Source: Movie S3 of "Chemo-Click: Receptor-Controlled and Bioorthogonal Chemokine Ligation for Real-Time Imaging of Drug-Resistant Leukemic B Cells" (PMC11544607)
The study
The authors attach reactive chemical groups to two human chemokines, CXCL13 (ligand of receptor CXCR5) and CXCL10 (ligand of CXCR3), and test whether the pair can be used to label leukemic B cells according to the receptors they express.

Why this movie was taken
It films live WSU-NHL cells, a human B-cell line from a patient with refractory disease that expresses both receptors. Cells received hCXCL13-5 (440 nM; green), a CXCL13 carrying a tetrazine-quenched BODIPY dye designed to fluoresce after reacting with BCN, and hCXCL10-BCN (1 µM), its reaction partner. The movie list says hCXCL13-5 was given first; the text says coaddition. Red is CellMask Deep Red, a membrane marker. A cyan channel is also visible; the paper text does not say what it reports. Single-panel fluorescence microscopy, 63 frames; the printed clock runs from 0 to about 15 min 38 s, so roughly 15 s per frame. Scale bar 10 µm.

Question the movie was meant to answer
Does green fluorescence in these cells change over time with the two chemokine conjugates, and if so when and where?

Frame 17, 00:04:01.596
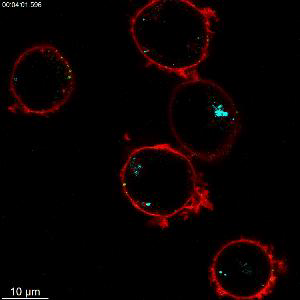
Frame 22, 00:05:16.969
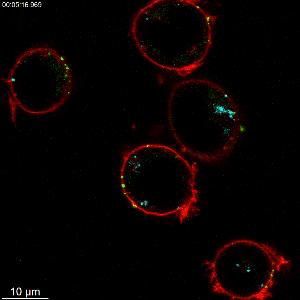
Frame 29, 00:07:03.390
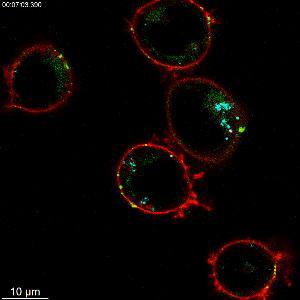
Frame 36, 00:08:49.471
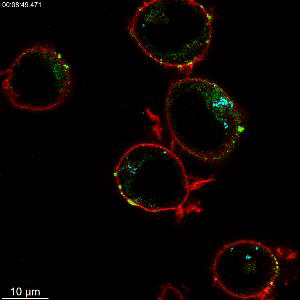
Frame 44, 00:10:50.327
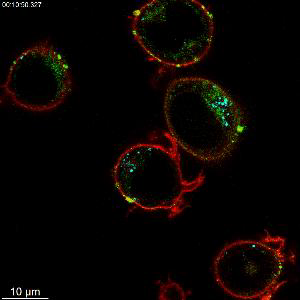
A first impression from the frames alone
Internal BODIPY begins as a fine haze while surface spots persist and grow. Frames show: cytoplasmic signal appears within about two minutes of the surface spots, or is inseparable from them in the isolated cell. It is grainy and diffuse rather than made of distinct bright vesicles, and no spot is seen leaving the membrane. Many surface spots persist or enlarge as the haze strengthens. Established knowledge: receptor-mediated uptake usually passes through discrete endosomes. Inference: the haze may come by a route separate from the bright spots, such as many sub-resolution endosomes from unclustered receptors, activation inside cells, or dye or a cleaved dye fragment in ER and other membranes. The surface-then-inside order alone therefore does not show that spots feed the interior.

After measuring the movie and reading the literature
Inner glow rises without visible input from spots
When two reactive chemokines meet on leukemic B cells, bright dots form and stay on the surface while a mostly diffuse glow spreads inside, and no dot was seen moving in; how the glow gets there was not tested.

The route of the interior glow is untested: the paper has no uptake block, cold arm, acid wash or compartment marker for it. What follows separates what is seen from what is inferred.

A quenched green dye on CXCL13 lights up when it meets BCN carried on CXCL10. In WSU-NHL cells this gives bright surface dots and a fainter interior glow. Dots appear first in 4 of 5 cells and together with the glow in 1 of 5; the lag is 0 to 75 s in the four named cells. In these four the glow keeps growing while dots multiply. None of 60 rim tracks moved inward by about 1 µm, but the linking had no positive control and 15 s sampling could miss fast uptake. Two corrections go against the first reader. The glow is finer than the dots, yet genuine LysoTracker granules score as fine, so tiny vesicles are not excluded; and compact green bodies do appear inside later.

The control movie, Raji cells with the same pair, is suggestive only. In 2 of 5 cells dots rose without interior change beyond noise, at ratios below all five WSU-NHL cells. The other 3 overlap WSU-NHL, one with a clear interior rise, another unmeasured cell is green inside, and Raji dots began late. So dots need not be accompanied by glow, but the cell lines are not cleanly separated. Raji interiors turn green with small BCN, at a far higher BCN dose, so this hints that dye can enter without proving it.

The Methods offer a reason: CXCL10-BCN was given for 15 min at 37 °C, cells were spun down, and dye-CXCL13 was added during filming, opposite to the caption. CXCL10 drives CXCR3 internalization in HEK293 cells. I favour, at 40%, ligation in fine compartments already holding CXCL10-BCN. Sub-resolution endosomes bringing product from dispersed surface receptors are close at 30%, loose lipophilic dye 17%, dots feeding the glow 11%. Dots and glow share a side in 1 of 4 cells, and a lag in most cells is also what feeding predicts. A room-temperature co-culture still shows dots with a dim interior, compatible with either.

The paper shows the glow under arrows and calls it intracellular but does not separate the pools; S17-S19, flow data, were not opened as images. The nearest relative outside it, BODIPY-tagged IL-33, raises the same question of dye against receptor uptake. The reader's caution is sound; its separate-route idea remains unproven.

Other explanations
A. Sub-resolution endosomes carrying product formed at dispersed surface receptors: 30%. For: interior follows surface in 4 of 5 cells; green and red (CellMask) share perinuclear patches, with weak texture correlation 0.32-0.38 in 3 of 4 cells and 0.11 in the fourth; texture test cannot exclude tiny vesicles. Against: simultaneous onset in the uppermost cell. Overlaps the favoured reading.
B. Free or cleaved lipophilic dye in ER and other membranes: 17%. For: resembles free dye plus BCN in S1; nuclear ring in 1 of 5 cells, which also has the weakest CellMask edge and may be unhealthy; always-on dye-labelled IL-33 from the same group may enter nonspecifically. Against: should light all Raji cells similarly; 2 of 5 show no change.
C. Visible spots feed the haze: 11%. For: same side of the cell in 1 of 4 (isolated, r 0.79, no rotation as high); a lag in 4 of 5 cells is what feeding predicts. Against: uppermost r -0.32, central 0.19, lower 0.33, none above chance; cell polarity also gives such a match; 2 Raji cells. WSU-NHL stained 10 min at room temperature show peripheral dots and a dim interior, which shows dots can precede haze but also fits slowed feeding; display scaling unknown.
D. Blur, bleed-through or compression: 2%. Haze is spatially distinct, spares the nucleus and grows.

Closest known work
Nearest, source PMC11544607 (opened, read in full): same cells and pictures, signal called intracellular, pools not separated. Left as new: only the timing of spots against haze, the absence of inward tracks, and 2 of 5 Raji cells with spots and no measurable haze.
PMC10823590 (same group, passages): BODIPY-tagged IL-33; receptor-dependent uptake in minutes, partial LysoTracker overlap, possible nonspecific entry of always-on versions. Same dye-versus-receptor worry; one ligand, no click partner.
PMC9532441 (passages): CXCL10 drives beta-arrestin-dependent CXCR3 internalization, early-endosome trafficking by BRET, HEK293 cells; makes preloading plausible, not a click probe or B cell.
PMC7188906 (passages): ACKR4 chemokine uptake, mainly vesicular receptor, acid wash and 8 °C against 37 °C; the control missing here.
PMC6900180, PMC11758221: search listing only. PMC10395273: opened, terms gave no match, not used.

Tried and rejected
First red outlines used wrong centres and missed two cells; redone. Autocorrelation as proof of diffuse haze: rejected, real LysoTracker granules score as low. Interior/spot ratio as a clean cell-line separator: rejected, 3 of 5 Raji cells overlap. Green/blue ratio in LysoTracker pixels: rose late (central 1.05 to 1.53, lower 1.10 to 1.26) but cannot tell overlap from haze in the same pixel. Angular match of spots and haze: positive in 1 of 4 cells, confounded by polarity. Green-red texture correlation: weak and open to chroma compression.

